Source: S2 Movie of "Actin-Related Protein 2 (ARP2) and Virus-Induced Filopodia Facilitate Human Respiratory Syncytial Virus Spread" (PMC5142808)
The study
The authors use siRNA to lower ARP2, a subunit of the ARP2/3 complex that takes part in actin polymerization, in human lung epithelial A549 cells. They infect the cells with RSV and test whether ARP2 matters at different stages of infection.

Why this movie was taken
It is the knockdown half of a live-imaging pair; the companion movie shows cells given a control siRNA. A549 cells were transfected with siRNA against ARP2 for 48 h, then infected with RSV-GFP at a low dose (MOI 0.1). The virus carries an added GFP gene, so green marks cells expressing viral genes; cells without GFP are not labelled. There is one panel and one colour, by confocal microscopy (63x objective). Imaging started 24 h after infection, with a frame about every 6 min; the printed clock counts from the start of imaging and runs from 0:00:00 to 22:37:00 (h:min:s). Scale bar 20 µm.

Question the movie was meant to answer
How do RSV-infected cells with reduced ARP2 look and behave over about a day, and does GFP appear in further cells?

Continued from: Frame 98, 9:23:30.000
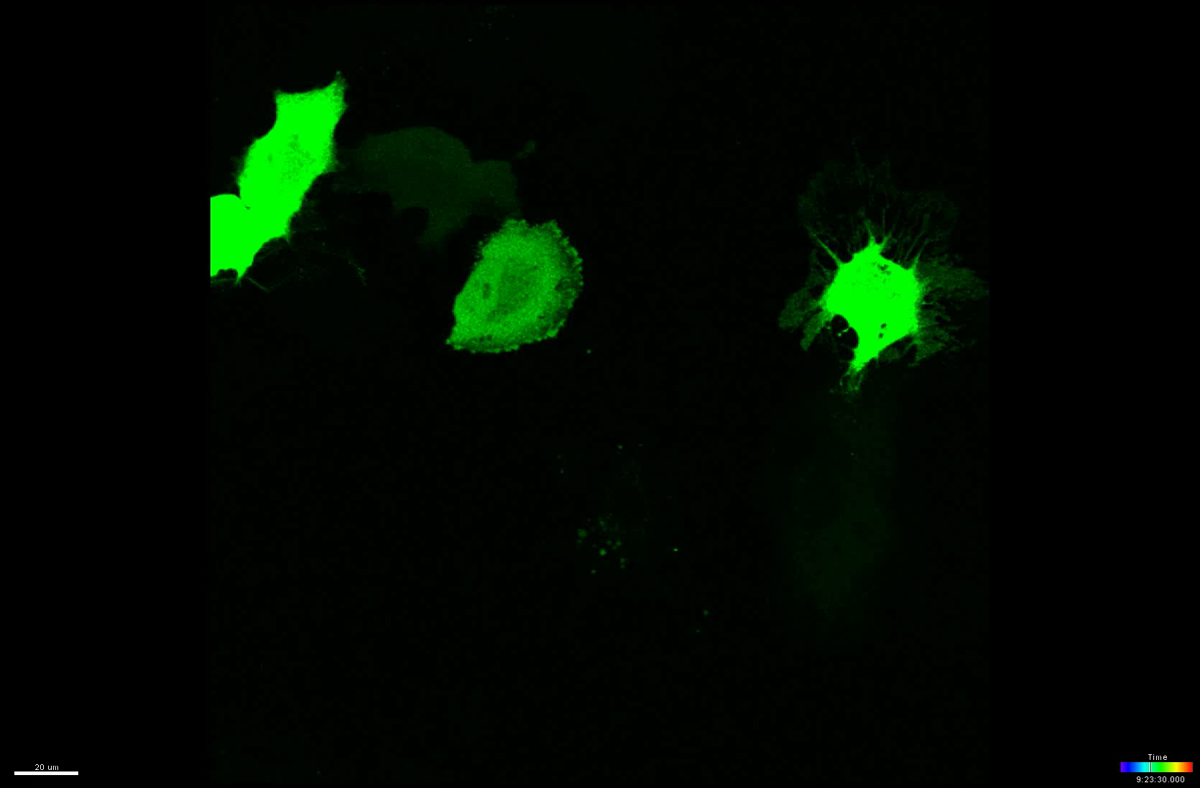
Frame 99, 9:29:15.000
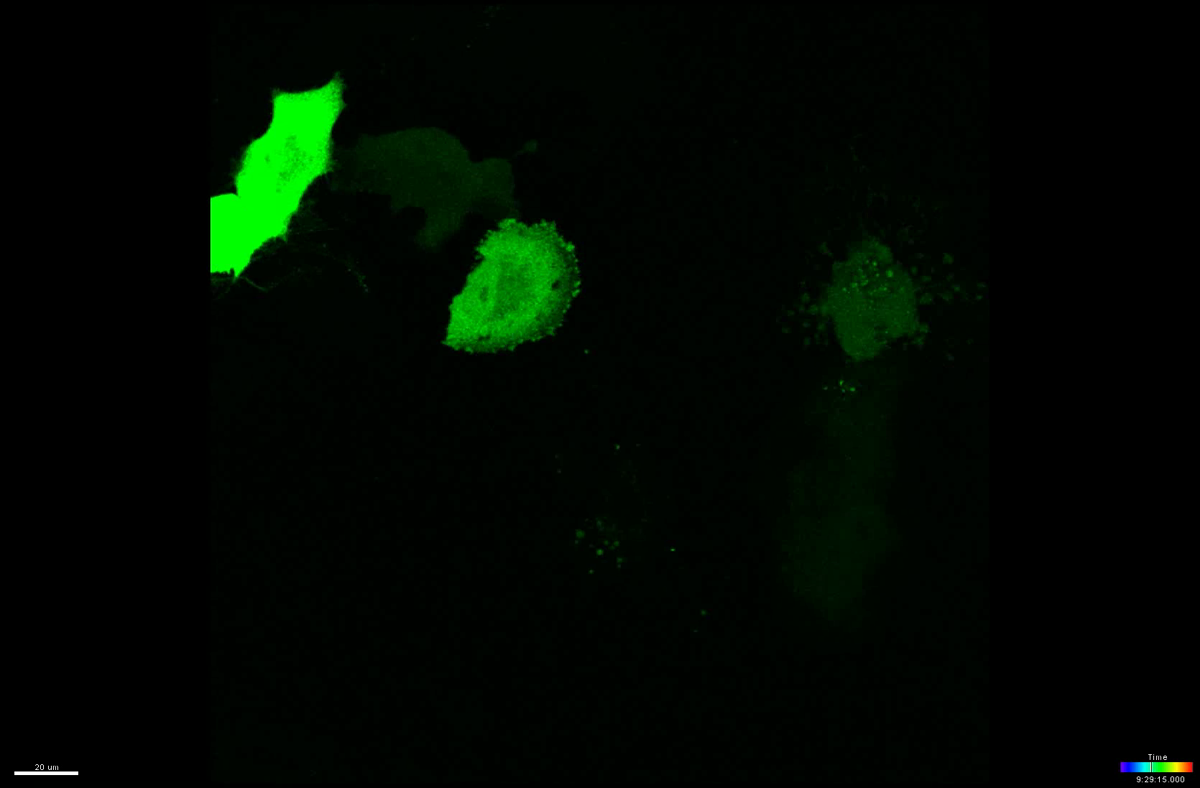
The right-hand infected cell has now probably died by membrane rupture, like the elongated cell. It loses most of its soluble GFP in one interval of under six minutes, while the intermediate cell and the brightest pair stay bright, so bleaching or focus loss cannot explain it. A dim, smooth-edged body remains, with its sharp holes gone, and puncta mark the body and old tail tip. The fibres and veils have broken into separate round fragments still lying near their old positions, as happens when adherent membrane loses its cytoskeletal support and reseals into vesicles.

The cell outlived its collapse by only about 45 minutes. Strong contraction has now preceded rupture in two infected cells, suggesting a shared lytic route, but its trigger remains unknown.

The large faint cell below keeps its signal, now slightly clearer, after its bright neighbour has dimmed. That rules out glare and places GFP inside this cell before the rupture, though not whether it made the GFP or received it from its neighbour.

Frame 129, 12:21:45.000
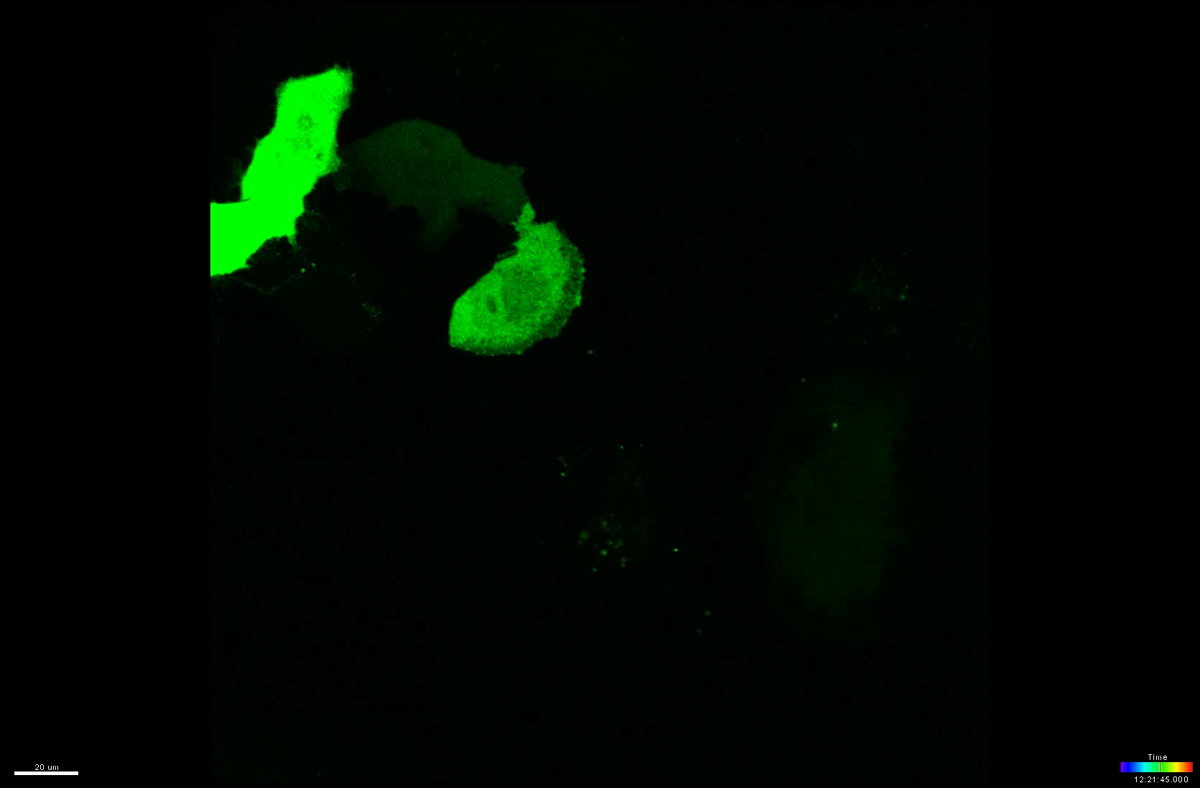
The intermediate infected cell pushes its membrane toward the faint cell. It lengthens several short fingers along the facing edge, fills in between them to form a lobe, then, in the last half-hour, narrows this into a point that reaches the faint cell's end. It can therefore still build protrusions with ARP2 targeted, through residual ARP2/3 or other nucleators; whether infection drives this is unknown. The faint cell loses its end knob and draws back much of its lower lobe. The two seem to touch, yet their GFP levels stay sharply different; soluble GFP should mix within minutes, so no open cytoplasmic bridge is evident.

The ruptured right-hand cell loses its remaining body signal by the next frame, within six minutes, leaving sparse puncta, which supports death. The large cell below stays GFP-positive but stops brightening within about 25 minutes of that rupture and stays flat to the end. New viral expression should have continued, so some of its GFP probably came from the dying neighbour, although slow expression remains possible. Beside the lower cell of the brightest pair, another faint oval signal becomes just detectable from about 11:15, probably a further cell beginning viral expression.

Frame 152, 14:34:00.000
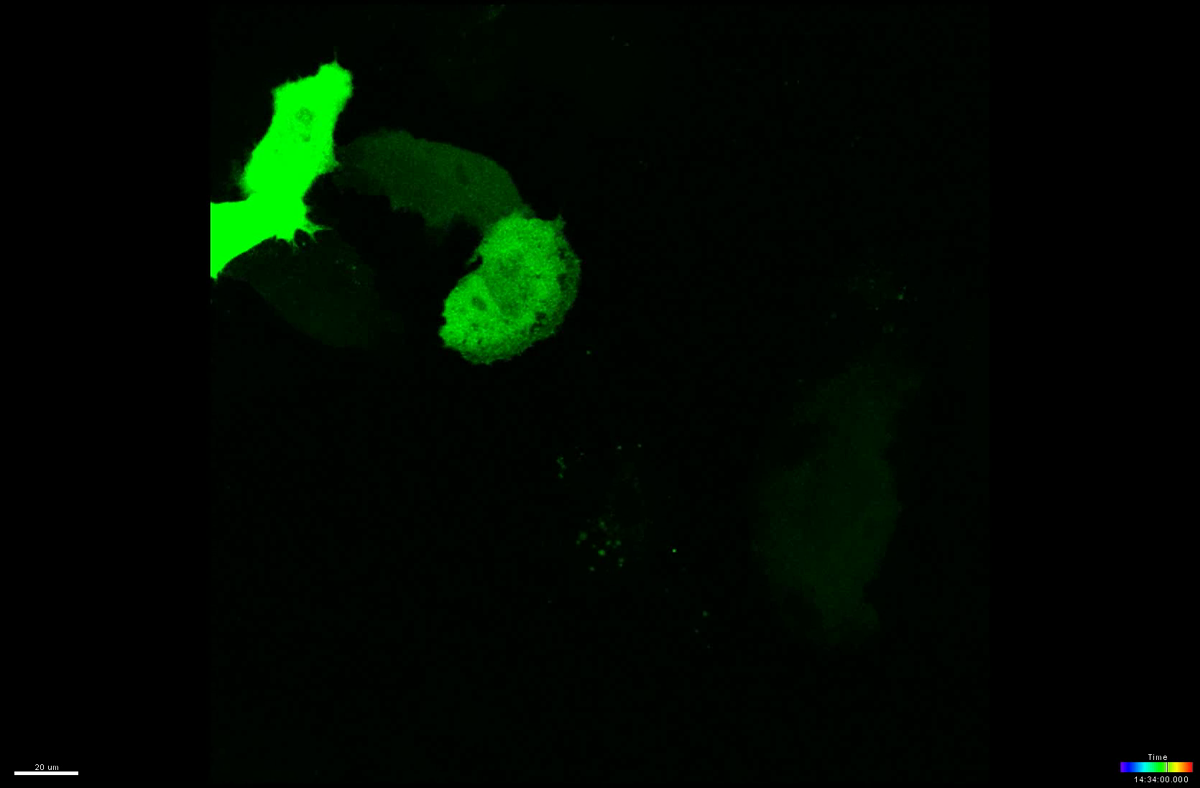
The cell directly beside the lower cell of the brightest pair is probably now expressing viral genes more strongly. Its GFP, a trace at the start of this interval, rises about fivefold above background over these two hours into a faint body with a defined outline. Such a slow, uniform rise fits new synthesis better than cytoplasm passing through an open bridge, and the cell-like outline makes glare unlikely. Virus probably entered hours earlier. The brightest pair is a plausible source, by contact or nearby release, but adjacency cannot prove it. Late in the interval the lower bright cell also sends short spikes toward this cell, too late to explain its infection. A barely detectable trace also appears at the upper edge of the field, possibly one more cell.

The intermediate cell widens its pointed contact into a broad lobe against the faint cell, so protrusion continues with ARP2 targeted. The faint cell brightens modestly as its lower lobe retracts, yet their GFP still does not equalise, again arguing against fusion. The large, dim cell becomes better outlined and slightly broader, and its GFP starts rising again from about 13:20, now without its dead neighbour, as its own viral expression would give.

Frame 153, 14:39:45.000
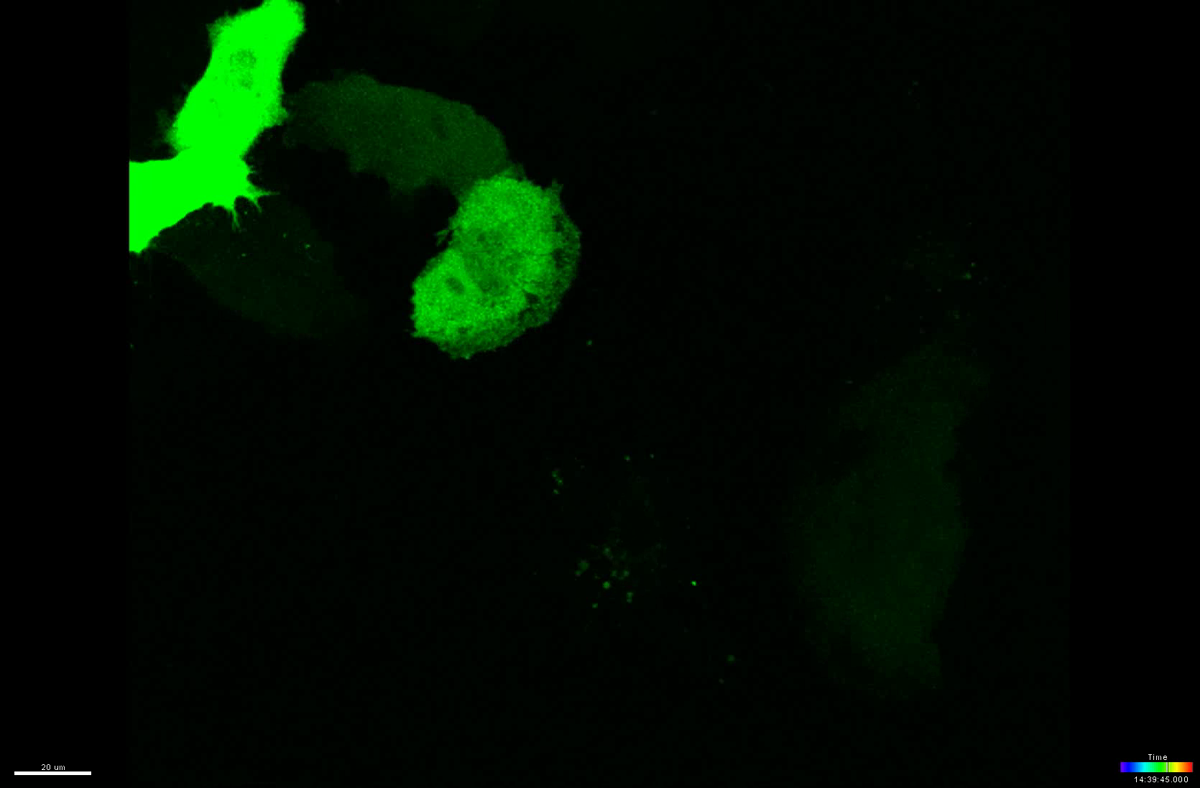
The infected cells are mainly reshaping their edges, and their apparent growth and displacement is not biological: the view is enlarged by about a fifth, as the longer scale bar shows. Allowing for that, the lower cell of the brightest pair lengthens its spikes by perhaps a micrometre or two over the newly GFP-positive neighbour. The intermediate cell puts out a small tuft of fingers from its concave flank. Growth over a few minutes fits filopodia, probably built by formins or residual ARP2/3, although retraction around anchored membrane could also expose such points. The spikes fit close contact, but do not show virus transfer.

The newly positive cell stays very faint beside its saturated neighbour, further evidence against an open cytoplasmic bridge. Its puncta look clearer, but slight refocusing could explain that, and soluble GFP cannot identify them as virus. No further cell gains GFP or ruptures.

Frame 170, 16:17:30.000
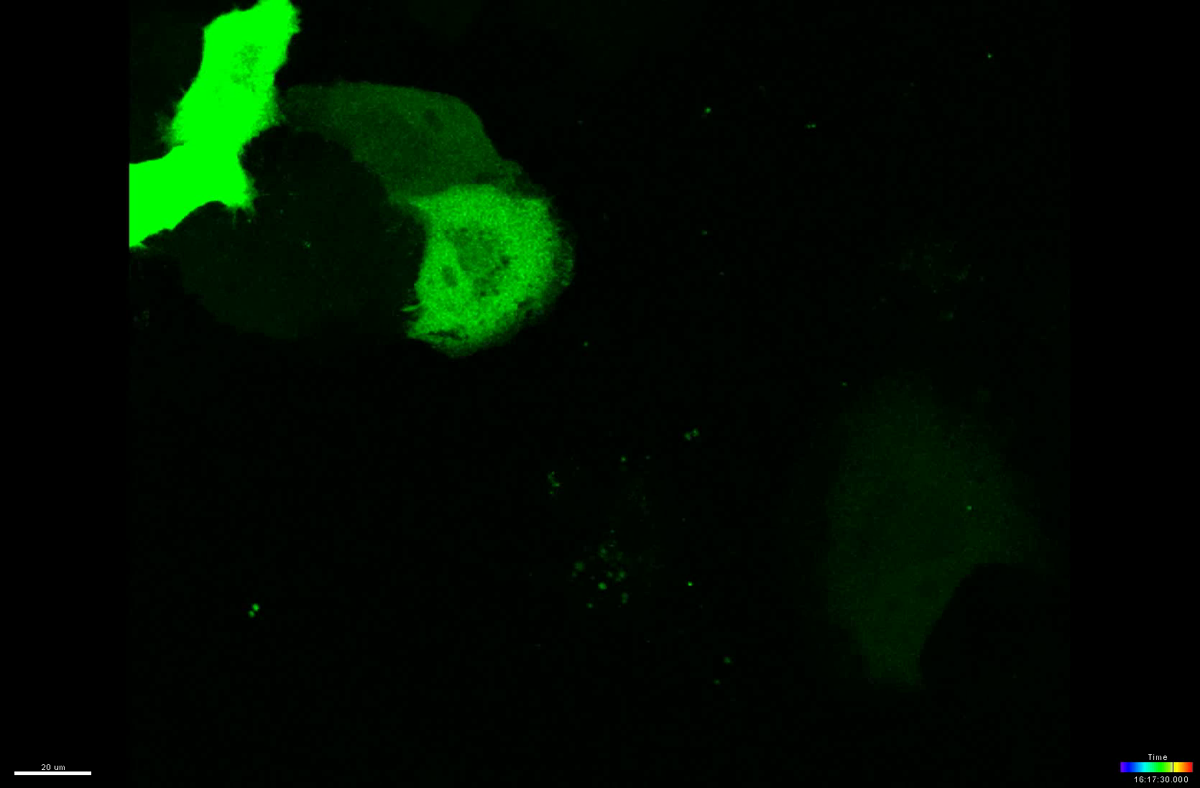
The newly GFP-positive cell beside the brightest pair has probably fused with an unlabelled neighbour. For half an hour it keeps its oval outline; then, between about 15:14 and 15:25, weak GFP fills the gap out to the faint and intermediate cells while the original body dims by about a third. The total GFP of the two areas stays nearly constant during this step, so existing GFP is redistributed, not newly made. Its puncta and far edge hold position. Soluble GFP mixing through an opened membrane, perhaps by RSV's fusion protein, would explain this sudden dilution. Very fast spreading and thinning is the main alternative, and unlabelled membranes leave this open. The brighter cells still keep separate GFP levels.

The intermediate cell hollows the flank facing this merged or spread cell and draws a point along the faint cell's border, while the lower bright cell shortens its spikes, so the spikes were transient.

The large dim cell brightens, withdraws its upper end and extends a lobe sideways around a rounded dark area, probably an unlabelled cell. Beside the upper bright cell, at the edge of the field, another faint cell slowly gains GFP. New scattered puncta are likely drifting or settled debris, not newly infected cells.

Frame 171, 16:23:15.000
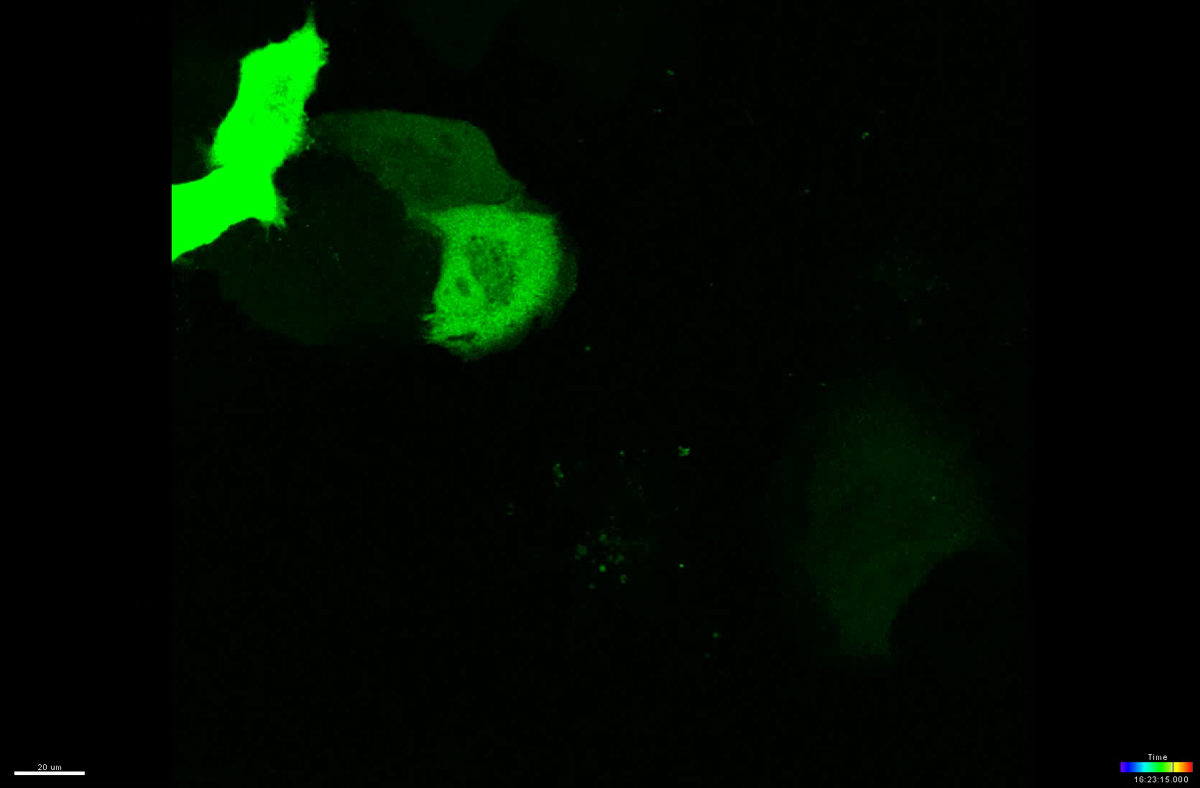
The infected cells change little in these six minutes. Their apparent shrinkage and inward shift come from the view being reduced by about a tenth, as the shorter scale bar shows.

The merged or spread cell keeps its weak, even GFP and its outline, with no return of the earlier oval body. A lasting dilution like this fits GFP having equalised through one cytoplasm, but a cell that has simply spread thin would look the same. Its brighter neighbours still share no GFP with it.

The intermediate cell draws its thicker cytoplasm slightly back from its outer side, leaving a dim, thin rim near the old margin and a sharper upper corner. It keeps short fingers at its lower end, and the lower bright cell keeps small spikes, so fine protrusions persist with ARP2 targeted.

Several isolated puncta have moved or vanished while those at the ruptured cell's site hold position, supporting loose debris versus attached remnants. No further cell gains GFP.

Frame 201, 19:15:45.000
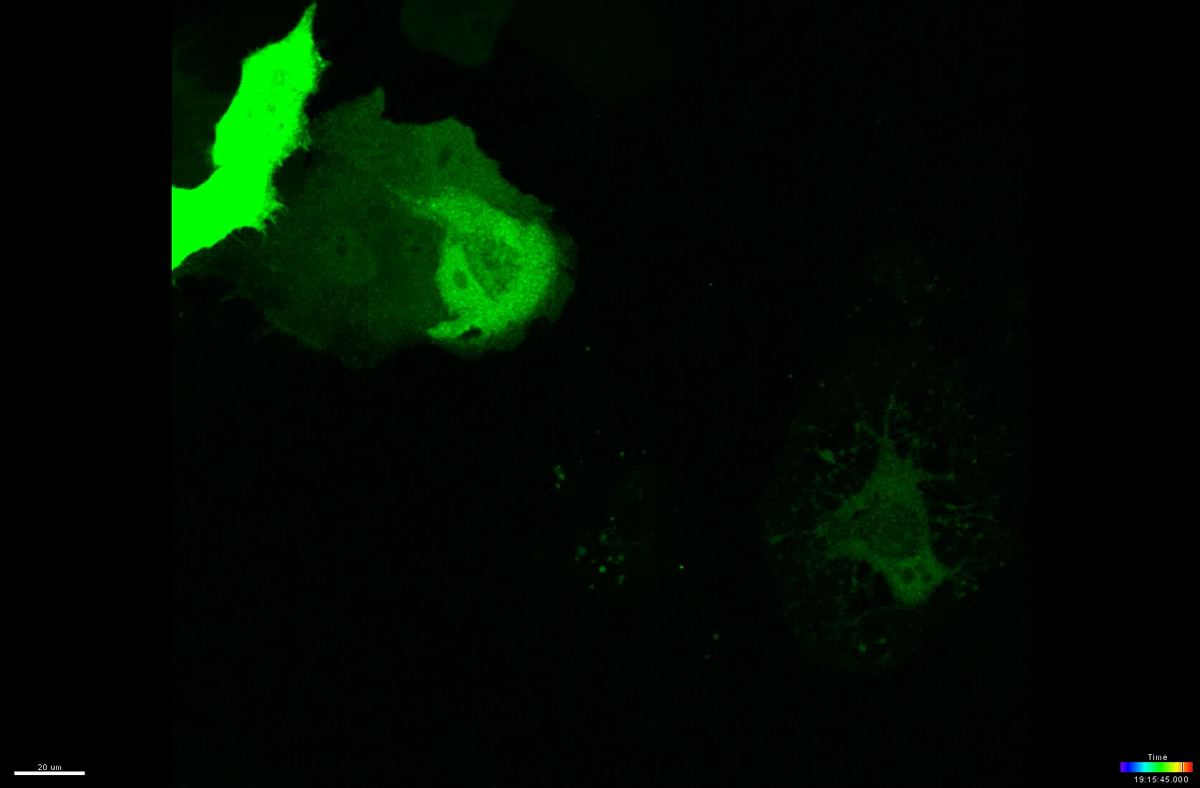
The large dim cell has collapsed like the right-hand cell: it holds its broad outline until 18:18, loses over a quarter of its area within the next six-minute interval, and by 18:47 is less than half its former size, a compact, star-shaped body ringed by retraction fibres that bead and reach toward its old margin. Such speed points to a contractile surge, not gradual shrinkage. Its GFP is concentrated by thickening, and its retention argues against rupture so far. As the body shrinks it shows a bright, displaced nucleus with dark nucleoli beside a large GFP-poor area, the arrangement seen in the right-hand and intermediate cells. This cell was only weakly GFP-positive, so contraction does not require high reporter expression.

The merged or spread cell brightens steadily and reveals two pale nuclei with dark nucleoli, favouring fusion over spreading, although a cell that was already binucleate remains possible. Its GFP approaches the faint cell's level, so their border becomes hard to see. The faint cell does not dim as sudden mixing would require, so fusion between these two is possible but not shown. The intermediate cell remains clearly brighter.

The cell at the upper edge of the field and the one beside the upper bright cell also carry slowly developing GFP, consistent with newly detectable viral expression.

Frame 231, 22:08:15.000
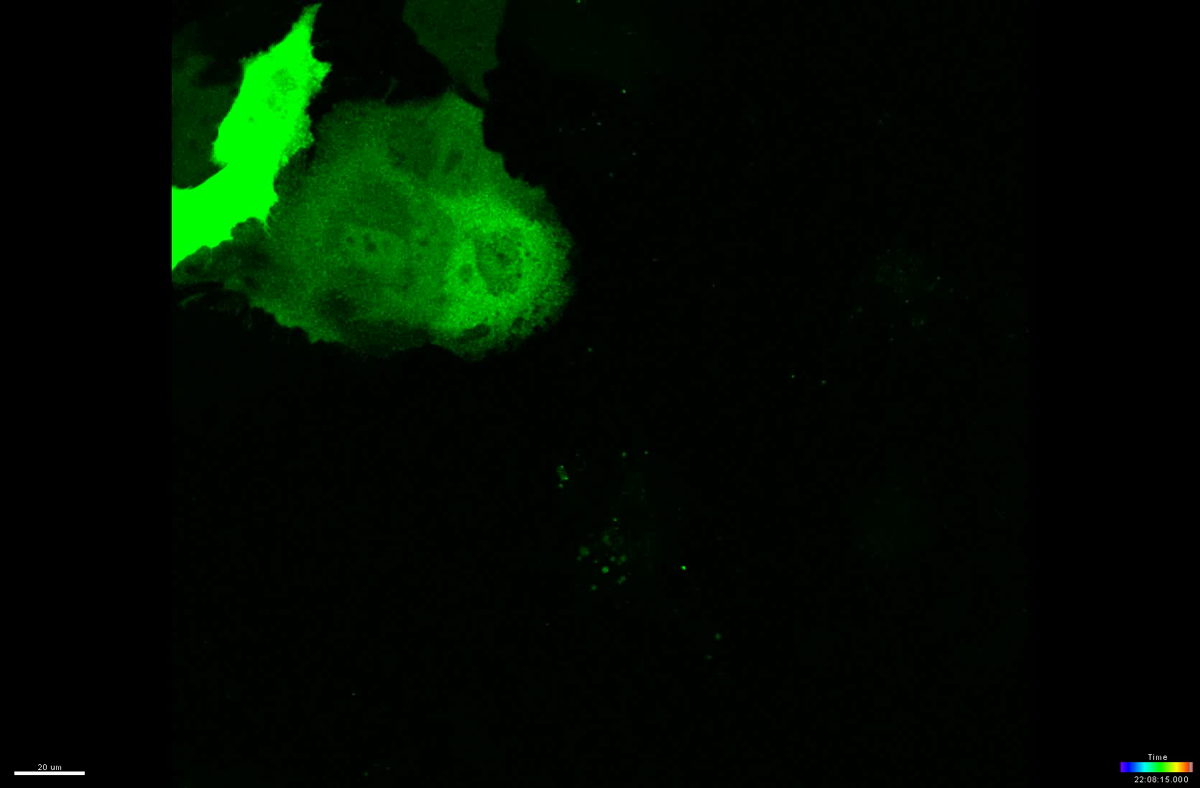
The contracted, star-shaped cell has ruptured, probably by the same lytic route. Its fibres break into droplets and it shrinks and dims from about 19:40; by 20:19 rounded blebs bulge from it, and by 20:30 almost all its GFP is gone. Contraction has now preceded GFP loss in three infected cells, without revealing the trigger.

The infected patch continues to build up GFP. The merged cell about doubles in brightness, with several pale nuclei visible, while the intermediate cell dims by roughly 15%. Their border is sharp until about 21:40, apart from a softer phase near 20:53, and by 22:08 it has blurred into a gradient. Slow flow of GFP through a small membrane pore, perhaps opened by RSV fusion protein, would fit these opposite trends. However, a border that has already softened and sharpened once also fits overlapping thin margins or small focus shifts, and the merged cell may simply be expressing more virus. The intermediate cell still holds clearly more GFP, so free mixing has not occurred, and the brightest pair does not share its GFP either.

The upper-edge cell brightens and extends a point to the margin of the merged mass, and the faint cell beside the upper bright cell roughly doubles its GFP, so viral expression continues with ARP2 targeted.

